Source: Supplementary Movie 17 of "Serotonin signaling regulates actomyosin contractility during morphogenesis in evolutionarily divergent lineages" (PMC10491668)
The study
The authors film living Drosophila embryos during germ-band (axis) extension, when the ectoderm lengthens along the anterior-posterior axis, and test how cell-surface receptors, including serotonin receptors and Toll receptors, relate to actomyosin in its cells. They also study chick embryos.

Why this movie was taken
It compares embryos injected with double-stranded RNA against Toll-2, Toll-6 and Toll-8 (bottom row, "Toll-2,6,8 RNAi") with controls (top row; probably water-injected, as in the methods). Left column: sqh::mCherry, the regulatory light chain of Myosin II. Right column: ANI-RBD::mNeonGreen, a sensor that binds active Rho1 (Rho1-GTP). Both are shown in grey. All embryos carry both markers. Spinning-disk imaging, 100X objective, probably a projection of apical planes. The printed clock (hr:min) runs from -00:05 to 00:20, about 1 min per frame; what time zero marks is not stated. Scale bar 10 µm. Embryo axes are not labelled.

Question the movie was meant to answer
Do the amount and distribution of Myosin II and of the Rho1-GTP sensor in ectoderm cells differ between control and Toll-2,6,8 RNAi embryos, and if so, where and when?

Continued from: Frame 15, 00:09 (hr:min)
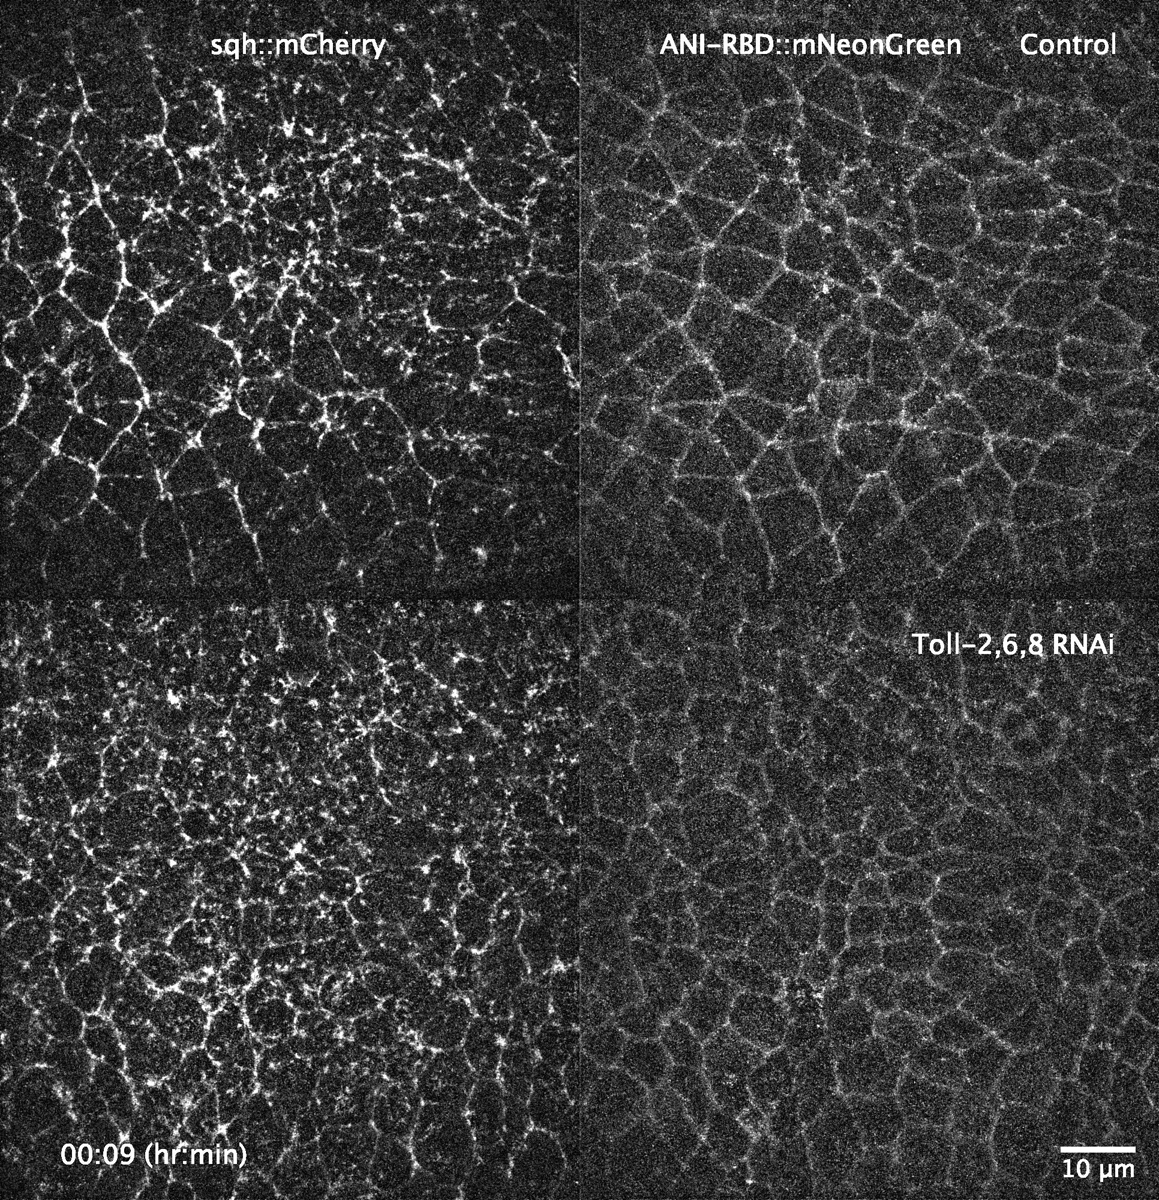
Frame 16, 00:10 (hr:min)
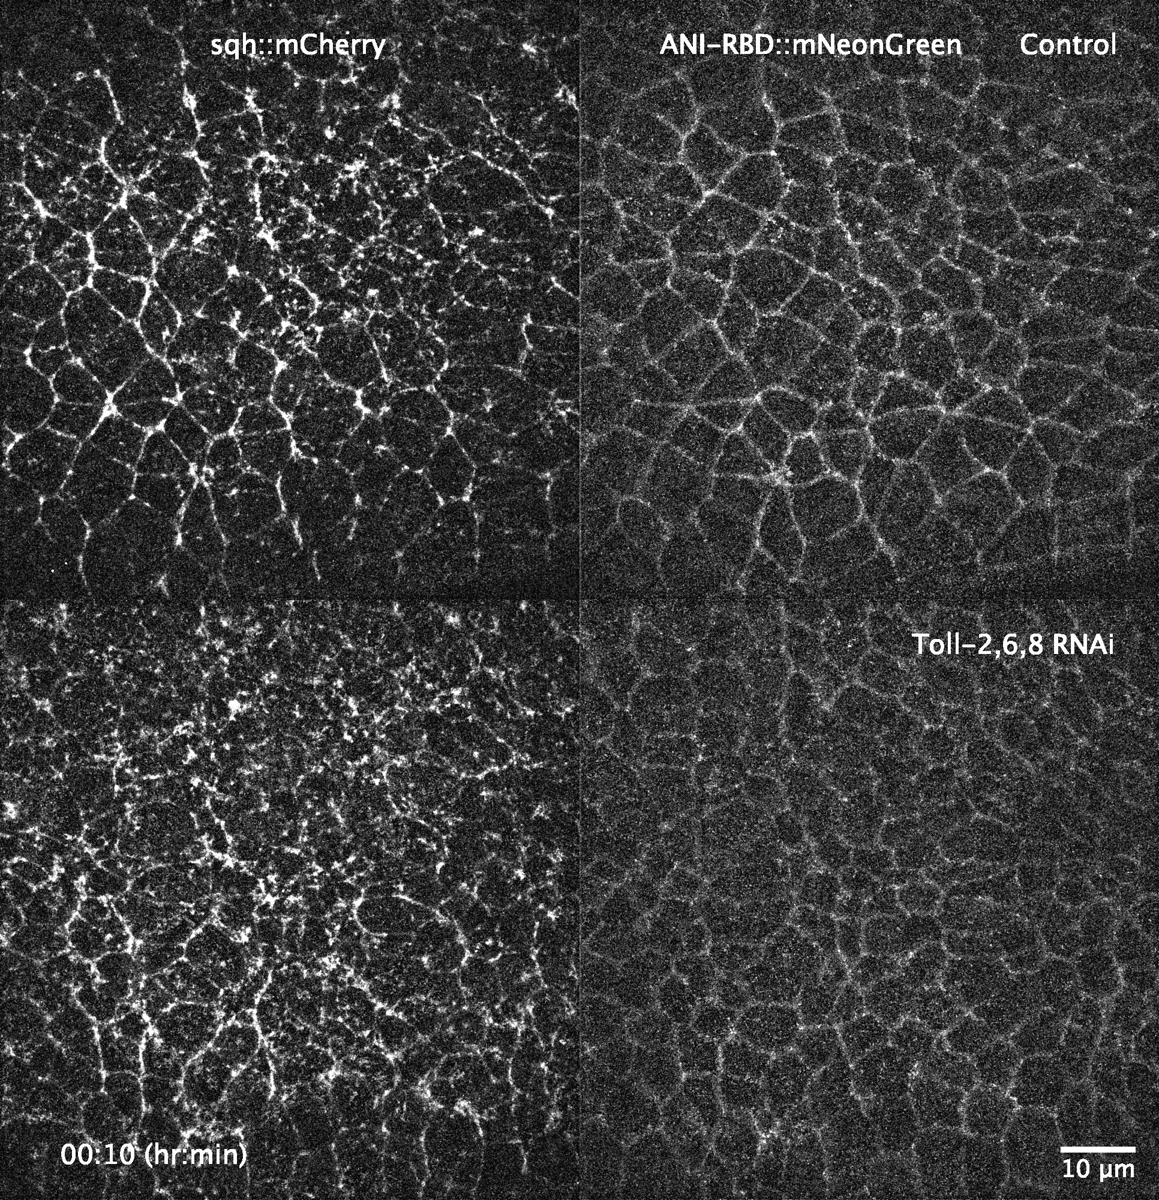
Control cells are concentrating Myosin II on junctions and vertices while one large medial contraction among them collapses and others build. The long Sqh cable drifts about another 4 µm but stays continuous. The spiky Sqh aster of a minute ago has dispersed, and the border next to it remains lined with Sqh, while medial clusters elsewhere among the rounder cells have grown. Near the trailing lines, Sqh condenses into compact spots where several borders meet. One lies where a Sqh-rich border 3-4 µm long stood a minute ago and now carries a clump of Rho1-GTP sensor, suggesting that local Rho1 activation is helping that contact shrink; another has little matching sensor rise. Such spots could be contacts shrinking towards a rosette, but they could also be brief vertex pulses, and I see no completed exchange.

Toll-2,6,8 RNAi cells have lost the sensor patch that coincided with dense Sqh, so that Rho1 activity was probably a short burst. Sqh remains abundant and clustered, yet several aligned lines persist in the same part of the field. The knockdown tissue therefore still pulses and builds some cables, with weaker continuity and a fainter sensor signal than control.

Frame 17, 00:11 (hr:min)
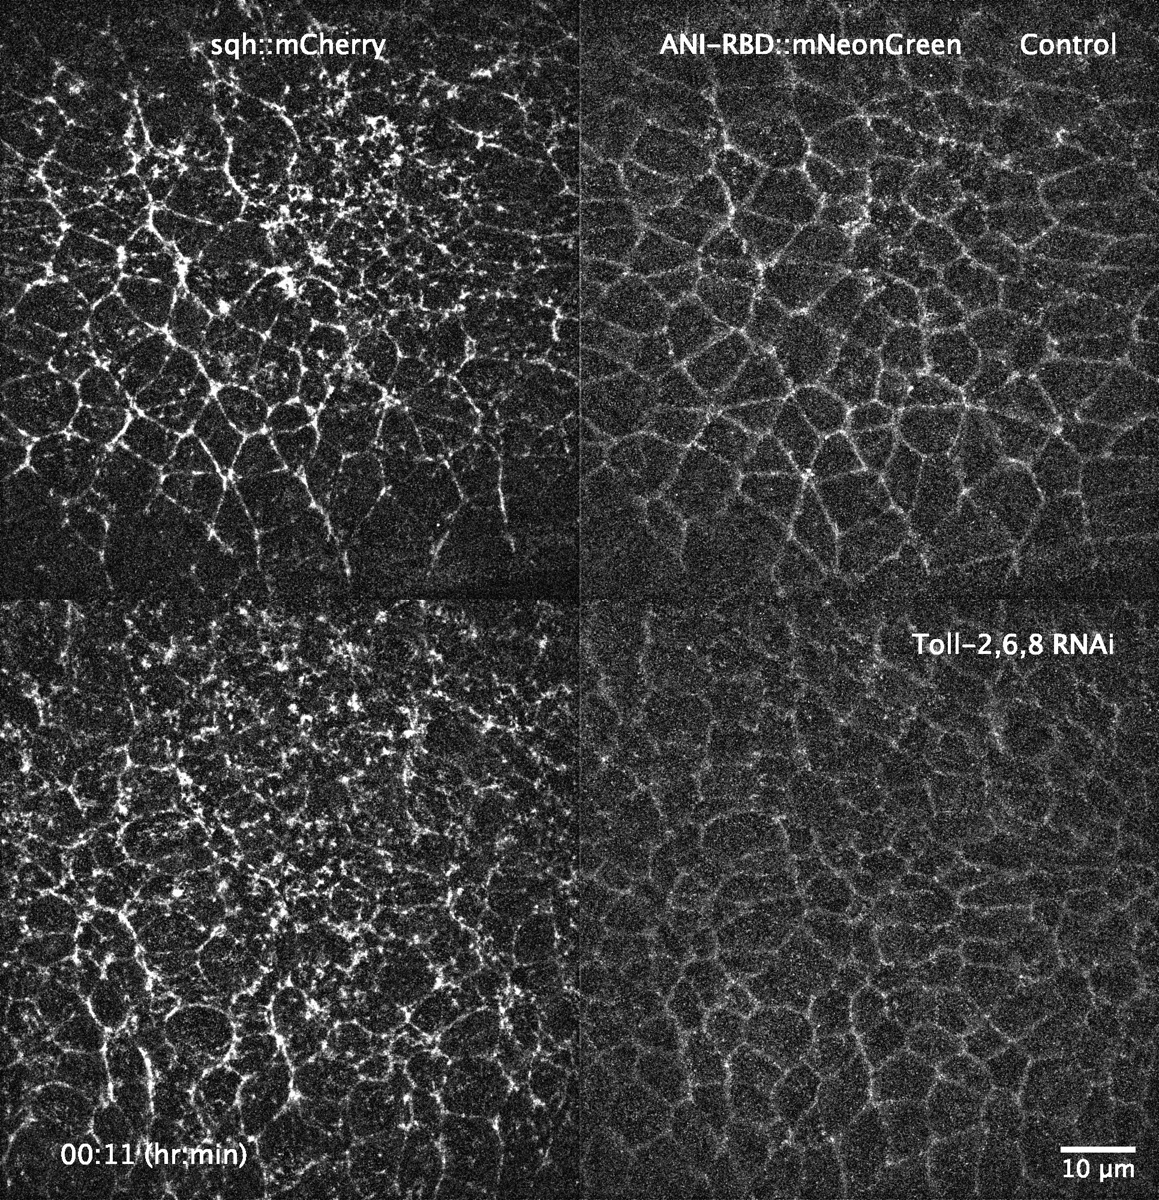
Control cells are drawing several contacts together at the vertex that carried the Rho1-GTP clump. The loose loop of Sqh there has tightened into one spot from which about six borders now radiate, and the sensor clump has shrunk to a compact point. This favours a rosette-like shrinking of contacts over a passing vertex pulse, with local Rho1 activity probably helping, though no new contact has grown to complete an exchange. The other vertex spot, with little matching sensor, also persists but is looser. Meanwhile the long cable drifts on and thickens at one node, and medial Sqh regathers among the rounder cells, with sensor puncta beside some clumps but not clearly at the largest.

Toll-2,6,8 RNAi cells still hold mostly clustered Sqh. Several aligned borders remain, and one carries a matching, faint line of sensor, so Rho1-linked junctional recruitment continues on some contacts. I see no comparable gathering of borders at one vertex.

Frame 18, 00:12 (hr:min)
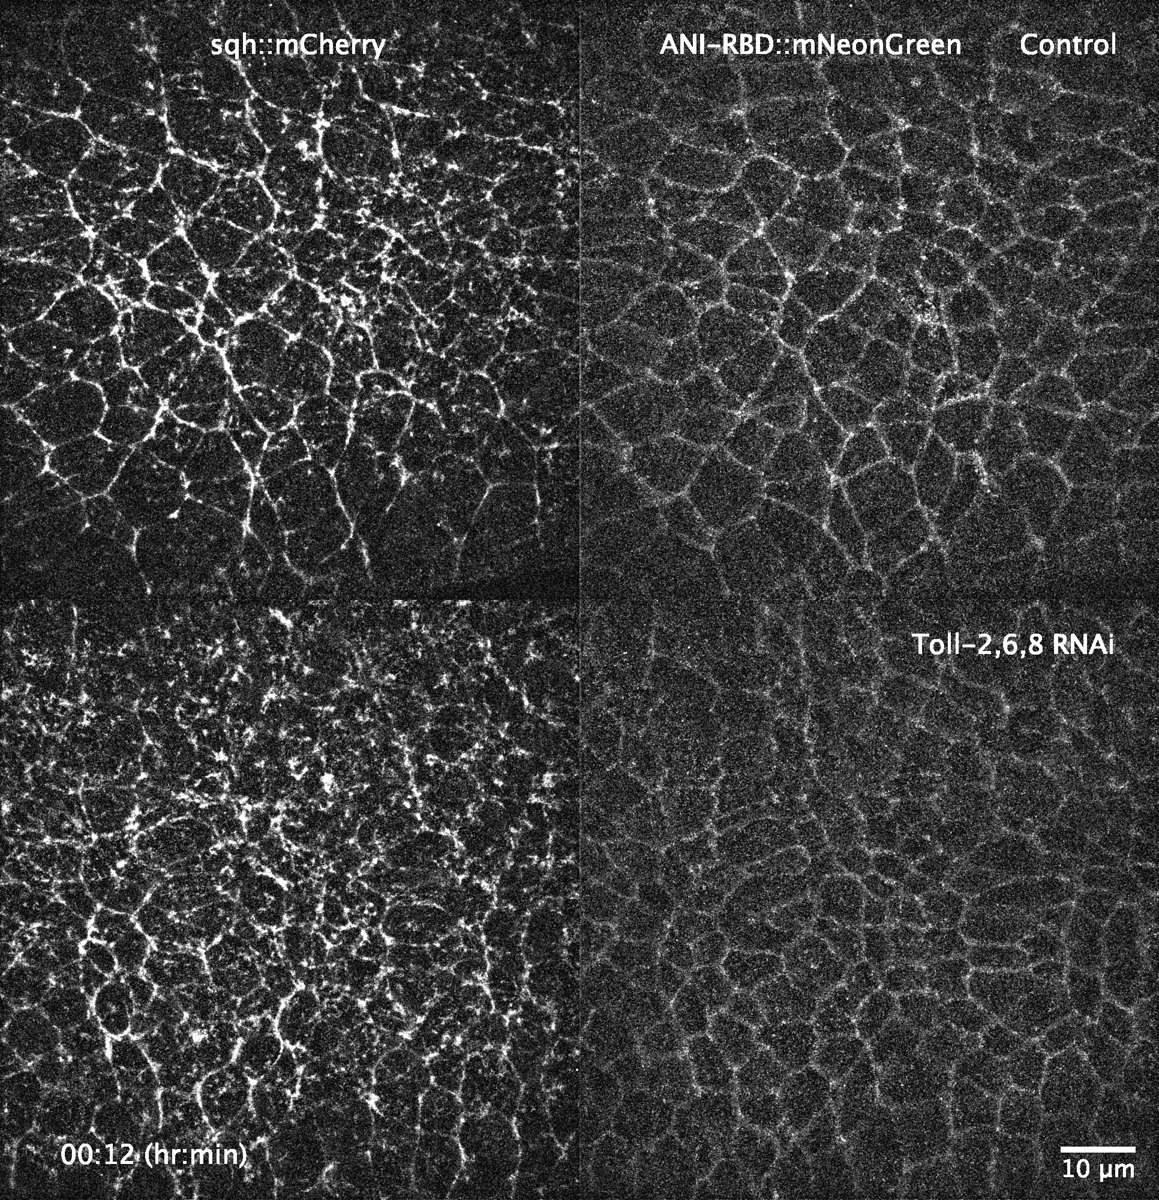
Control cells are loading more Myosin II onto junctions while their largest medial clumps break up. Junctional Sqh rises among the rounder cells, so thin bordering lines stand out; the biggest clump of 00:11 has mostly dispersed, leaving Sqh along a border and smaller clumps beside it. Overall medial Sqh falls only slightly, so this is a redistribution rather than a general relaxation. Rho1-GTP sensor puncta accompany the smaller clumps. Sensor puncta also line a short border farther along, where Sqh has gathered, consistent with a new local Rho1 burst recruiting myosin. The rosette-like vertex has drifted with the tissue and still joins several borders, but its Sqh and sensor spots are less prominent. Its contraction may be easing, though no new contact is evident. Higher up the cable, Sqh forms two small loops 1-2 µm across; the sensor outlines no cell of that size there, so they are probably cortical Sqh strands beside the cable rather than a squeezed cell.

Toll-2,6,8 RNAi cells also keep dense medial Sqh clusters, beside short cables. Their faint sensor outlines borders in several directions, including a pair roughly perpendicular to the cables, so Rho1 activity remains weakly biased.

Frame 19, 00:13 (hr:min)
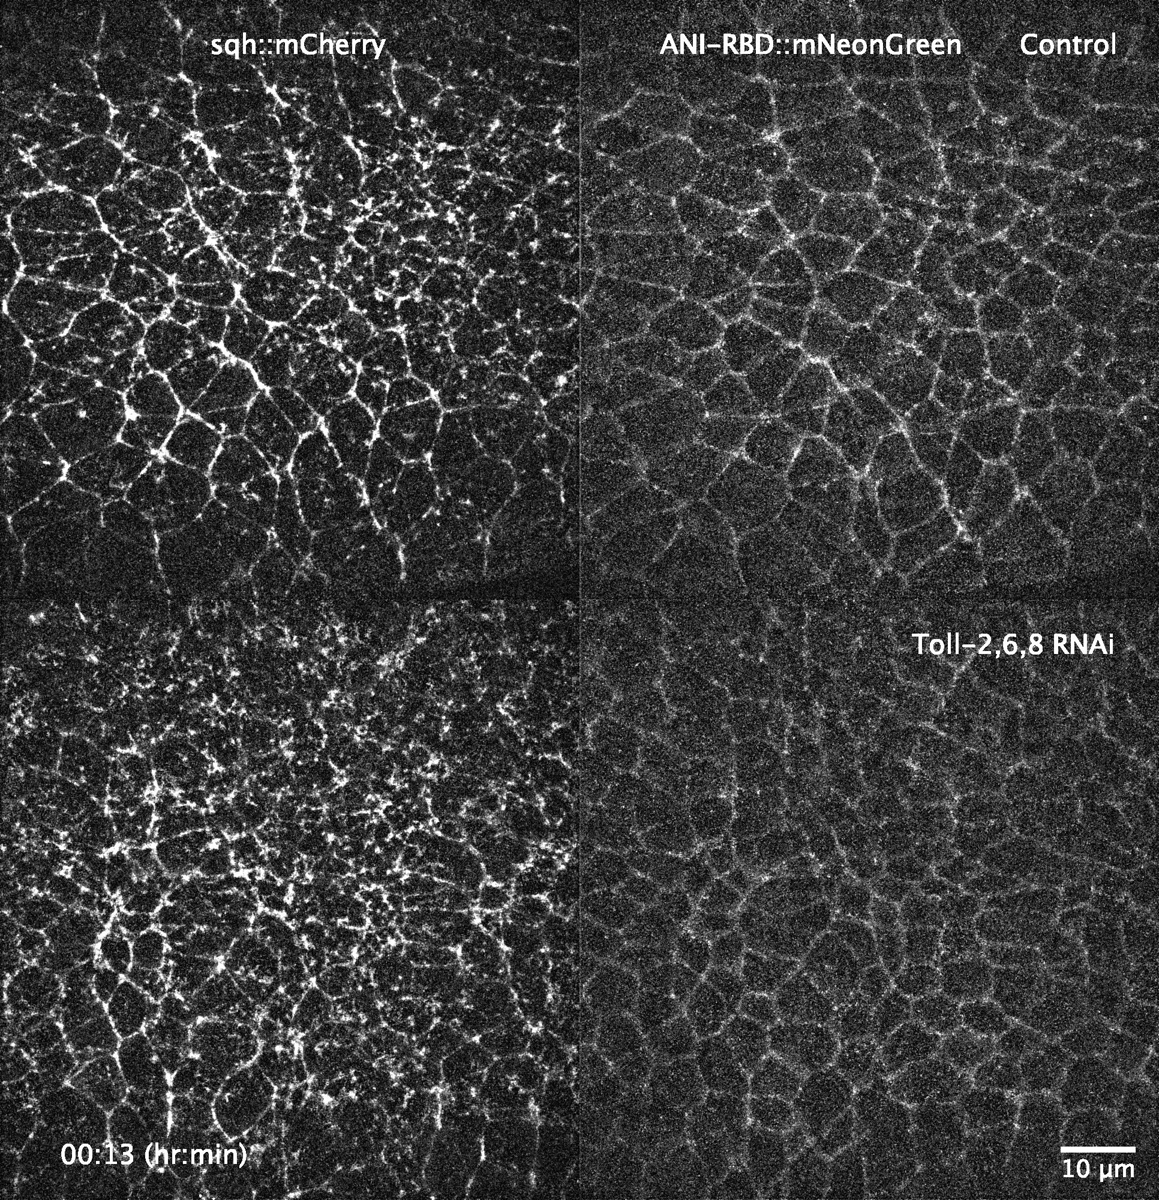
Control cells are pulling hard on one stretch of the long cable while a rosette begins to open nearby. The sheet moves about 4 µm, and on that stretch Sqh thickens into a nearly unbroken bar matched by some of the strongest Rho1-GTP signal in the field. Rho1 there is probably recruiting more junctional myosin. The small Sqh loops seen there have gone, while the neighbouring cell keeps its apex, so no cell was squeezed out. The sensor puncta on the short border have faded, as expected for a brief burst. At the rosette, the borders no longer meet at one point: two vertices now stand about 2 µm apart, across the direction of the lost border, and the sensor spans the gap. The two cells that lay at the ends of that border are probably starting to touch. Medial Sqh has broken up or regathered into many small clusters among the smaller cells, with little matching sensor rise.

Toll-2,6,8 RNAi cells still carry dense medial clusters and a few aligned borders. Their perpendicular pair of sensor-marked borders no longer stands out, so that local bias was probably transient; no comparable Rho1-rich cable forms.

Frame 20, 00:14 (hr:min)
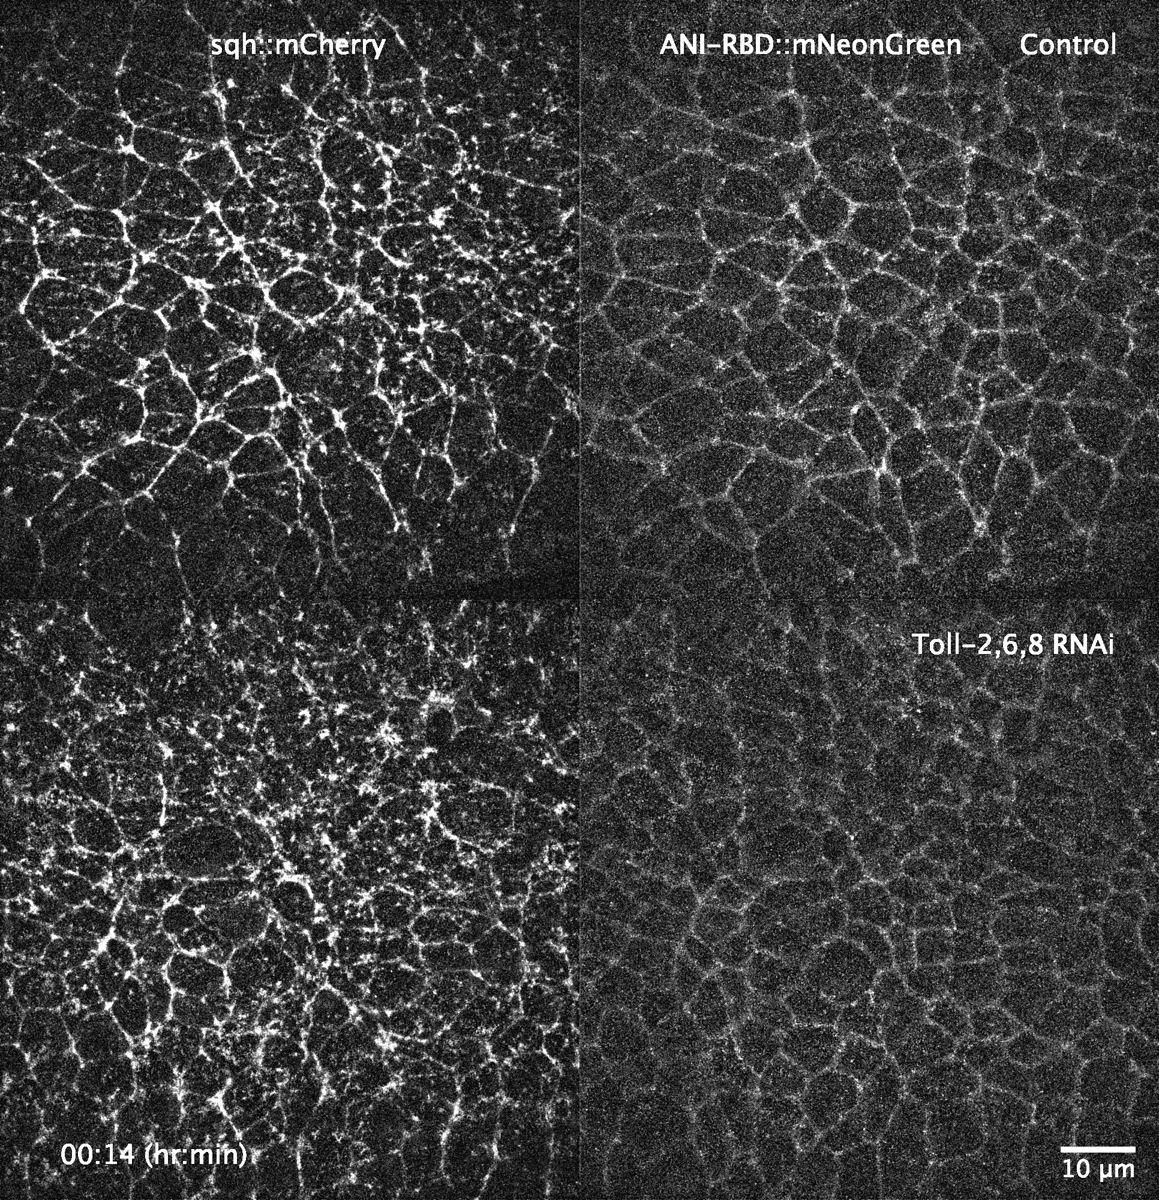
Control cells are redistributing contractile effort along the cable and separating the rosette into two junction points. The thick Sqh bar drifts about 4 µm with the tissue, but now thins between bright nodes, and its Rho1-GTP signal no longer stands out, so the peak at 00:13 was probably a burst superimposed on a lasting cable. Strong sensor spots lie elsewhere, including a vertex farther along the same line beside a narrow cell. At the former rosette, the two vertices stay about 2 µm apart and a short sensor-marked contact now joins them. Cells that earlier met only at the ends of the shrunken border thus appear to touch, a small neighbour exchange. Beside the cable, a round cell whose Sqh was patchy is now ringed by a nearly continuous line, without a clear sensor rise; junctional recruitment there is not confined to one orientation.

Toll-2,6,8 RNAi cells have partly cleared medial Sqh: several large, rounded profiles are dark inside, with outlines in many directions. This could be a pulse trough, early mitotic rounding or a focus shift. Their sensor stays faint, so junctional Sqh again increases in visibility without matching Rho1 enrichment.

